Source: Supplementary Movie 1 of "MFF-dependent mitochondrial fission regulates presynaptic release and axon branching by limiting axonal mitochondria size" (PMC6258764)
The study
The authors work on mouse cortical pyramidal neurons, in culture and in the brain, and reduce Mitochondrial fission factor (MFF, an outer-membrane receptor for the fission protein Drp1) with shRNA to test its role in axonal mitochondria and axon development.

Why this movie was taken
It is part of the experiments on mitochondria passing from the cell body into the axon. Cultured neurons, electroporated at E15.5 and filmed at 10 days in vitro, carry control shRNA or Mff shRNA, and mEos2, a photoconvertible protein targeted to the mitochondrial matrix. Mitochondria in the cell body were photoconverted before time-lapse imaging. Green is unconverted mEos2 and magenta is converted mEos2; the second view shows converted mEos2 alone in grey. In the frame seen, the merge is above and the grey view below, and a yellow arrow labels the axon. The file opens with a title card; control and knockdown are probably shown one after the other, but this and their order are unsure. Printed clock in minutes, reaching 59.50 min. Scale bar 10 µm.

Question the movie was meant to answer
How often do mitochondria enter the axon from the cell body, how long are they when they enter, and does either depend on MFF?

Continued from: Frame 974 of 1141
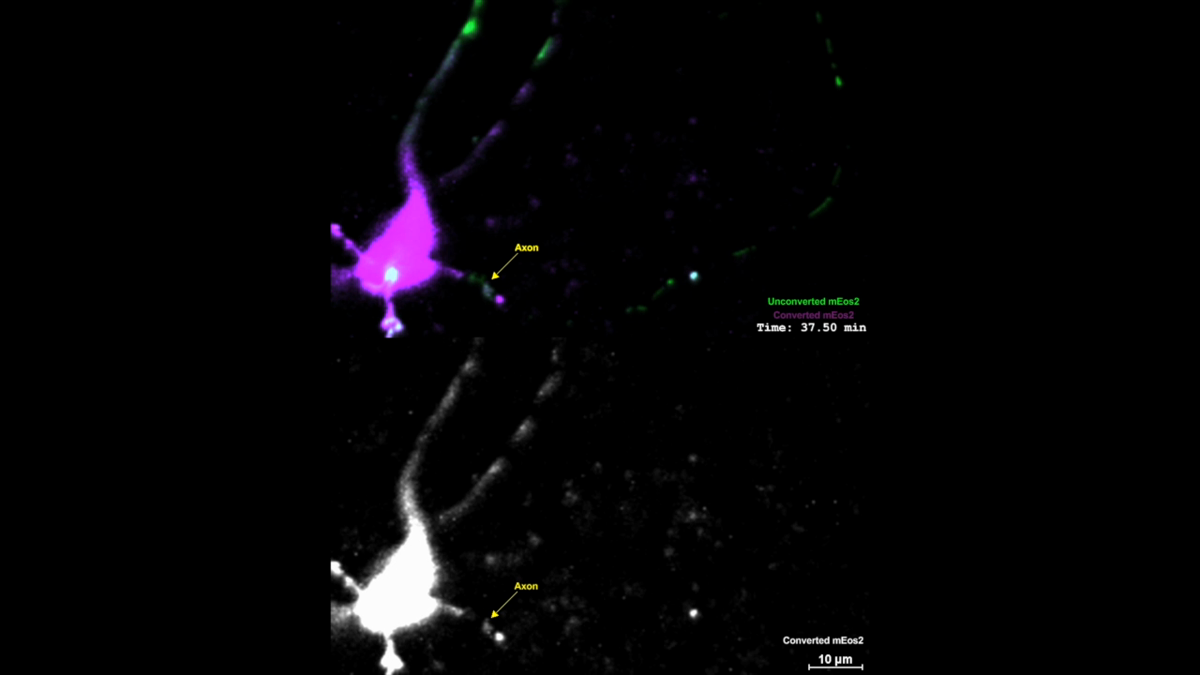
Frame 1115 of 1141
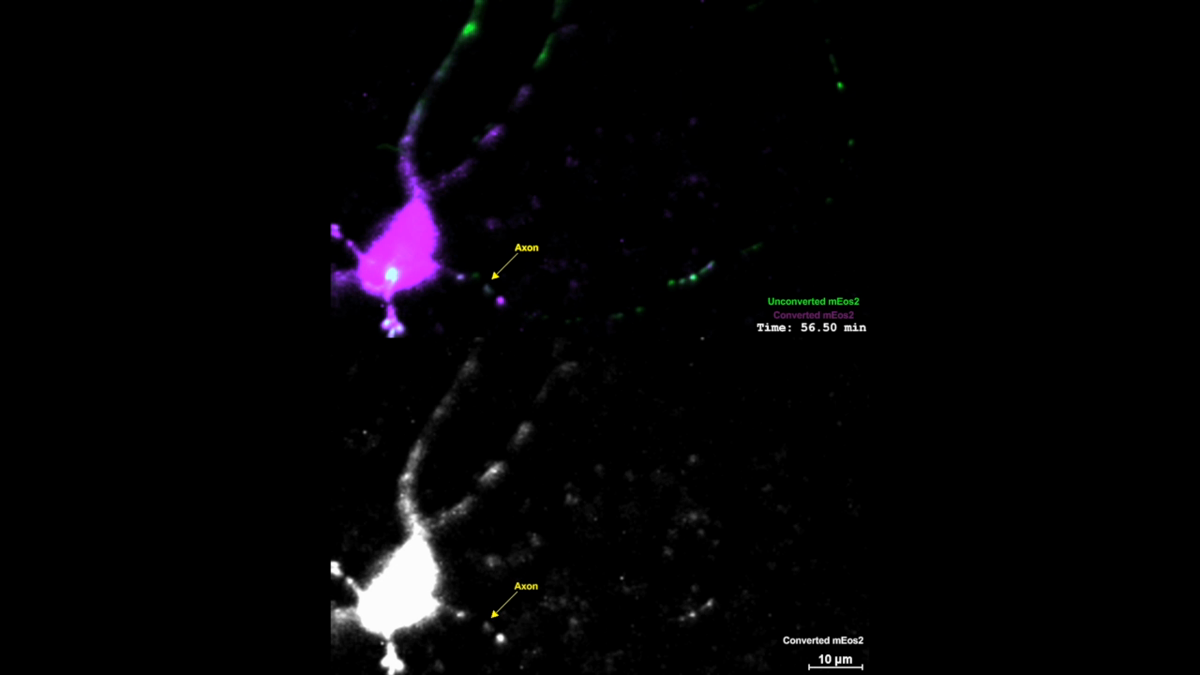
The MFF-knockdown neuron now probably shows a mitochondrion sharing its matrix with a neighbour far out in the axon. The compact, mixed-label organelle is bright in converted mEos2 at 37.50 min, and an unconverted stretch lies against it from about 40 min. Between 42.50 and 43.00 min converted signal spreads into that stretch, giving a thread of about 5-7 µm that persists to 56.50 min, while the compact part dims. Lasting spread with dilution favours fusion; bleaching fits poorly because the converted mitochondrion near the axon's base stays bright. From about 52 min a mixed-label piece appears to move back from there toward the cell body, so separation still occurs.

Smaller cargo keeps leaving the base. A purely converted unit of about 2.5-3 µm, first clear beyond the parked mitochondrion at 43.00 min, passes the fused pair and covers about 20-25 µm every 30 s, so it could have left the cell body between two time points. Units of about 2-3 µm at 46.00 min and 1-1.5 µm at 48.00 min appear just outside the cell body and can be followed outward. Reduced MFF therefore does not make every entering mitochondrion long. The mixed-label unit nearest the cell body barely advances, and the compact newcomer stays docked.

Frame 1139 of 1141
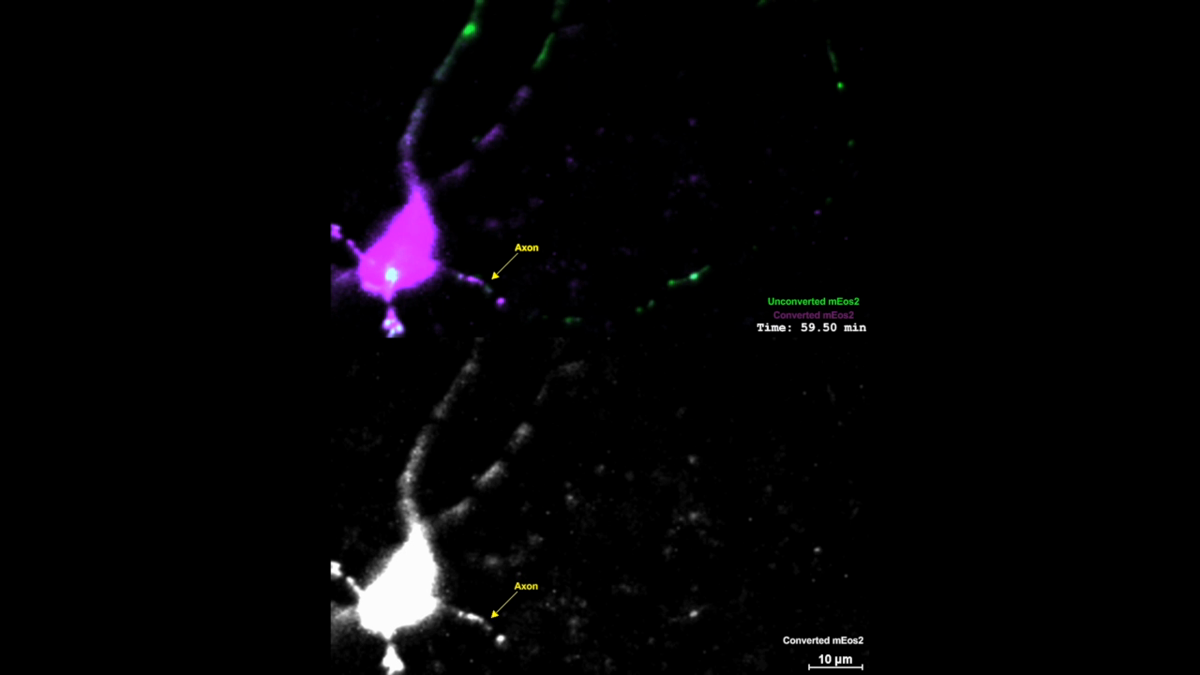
The MFF-knockdown neuron ends with another sizeable mitochondrion leaving the cell body. The small mixed-label unit at the axon's base stays put through 59.50 min, but within the last 30 s a bright, purely converted stretch of about 3.5 µm has appeared between it and the parked mixed-label mitochondrion. Its different label makes it distinct from both, so it is probably a new entry moved out by kinesin, neither growth of the small unit nor filling of the resident; a faint trail still links the group to the cell body.

Farther out, the shared converted thread fades toward a compact spot, while a small converted unit moves outward some 20 µm beyond. That unit approached from the base and was alongside only briefly, so it does not explain a spread that had already lasted over ten minutes, and the fusion reading stands as probable.

Overall, reduced MFF accompanies longer, though not uniformly long, entering mitochondria. About seven possible entries in an hour are at most somewhat fewer than the control's four or five in 30 min, but time points 30 s apart instead of 10 s could hide fast ones, and one axon each cannot settle frequency.

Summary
Cortical neurons supply their axons with mitochondria from the cell body. Motors move them along microtubules, while fusion and MFF-Drp1 fission set their length. Photoconverted mEos2 marked those of somatic origin.

With MFF present, the control neuron sent out about four or five short mitochondria in 30 min, each about 1-2 µm long. Two bright ones, separate from the cell body by 9.33 and 23.50 min, advanced slowly past a parked mitochondrion; smaller ones left quickly at about 15.17 (probable), 21.67 and 28.17 min. The first separated into two compact units at about 17.5 min, and a long resident came apart between 19 and 21 min. Travellers farther out reached about 0.4 µm/s or more.

The MFF-knockdown neuron began with long, thin mitochondria in what was probably its distal axon. It released a converted mitochondrion about 5 µm long by 9.50 min, a second of about 3-3.5 µm at 10.50 min, and a thread about 20 µm long that was free by 31.00 min and moved at about 0.5 µm/s. Smaller units of about 1-3 µm followed at 43.00, 46.00 and 48.00 min. A stretch of about 3.5 µm was leaving at 59.50 min, and in the closing frame, just after 60 min, it lies beyond the parked mitochondrion. A distal resident became lastingly converted after the first newcomer reached it at 15.50 min, and later probably shared that label with a neighbour. Division at the cell body was never resolved.

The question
The movie answers partly. Length: control newcomers were about 1-2 µm (frames 323 and 605), whereas the knockdown released mitochondria of about 5 and 3-3.5 µm (frame 833) and about 20 µm (frame 974). This supports MFF limiting size before or during entry, although short newcomers persisted. Frequency: four or five entries in 30 min in the control and about seven possible entries in 60 min in the knockdown suggest at most a modest reduction. The control was sampled every 10 s and the knockdown every 30 s, so fast entries are easier to miss in the knockdown. The description published with this movie gives about eight entries per hour in control and three in knockdown neurons, and reports a significant reduction across 12 and 19 axons; this pair of axons alone could not establish that. An MFF rescue would test specificity.

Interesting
1. Bright control newcomers crept near the axon's base, while dimmer ones crossed it in tens of seconds and others moved at 0.4 µm/s or more farther out, past parked neighbours. Pausing is therefore probably a property of each organelle more than a uniform barrier. The difference in speed is fairly certain, its cause is not. Faster imaging with an ankyrin-G marker, then disrupting actin or anchoring, would test this.

2. A control traveller left a resident still compact and converted, whereas in the knockdown a resident kept converted label for over 40 min after a newcomer reached it. Contacts may more often end in lasting mixing when fission is weak. Confidence is moderate that the knockdown case is fusion and low that the two cells differ in general. Converting single residents and using separate matrix and outer-membrane labels, with and without mitofusins, would test it.

3. In the knockdown, residents near the cell body stayed short while probable distal ones stretched over 10 µm. Other Drp1 receptors may act proximally, or distal fusion may dominate. Confidence is low, because chains of mitochondria can look continuous. Electron microscopy and additional MiD49, MiD51 or Fis1 knockdown would test it.

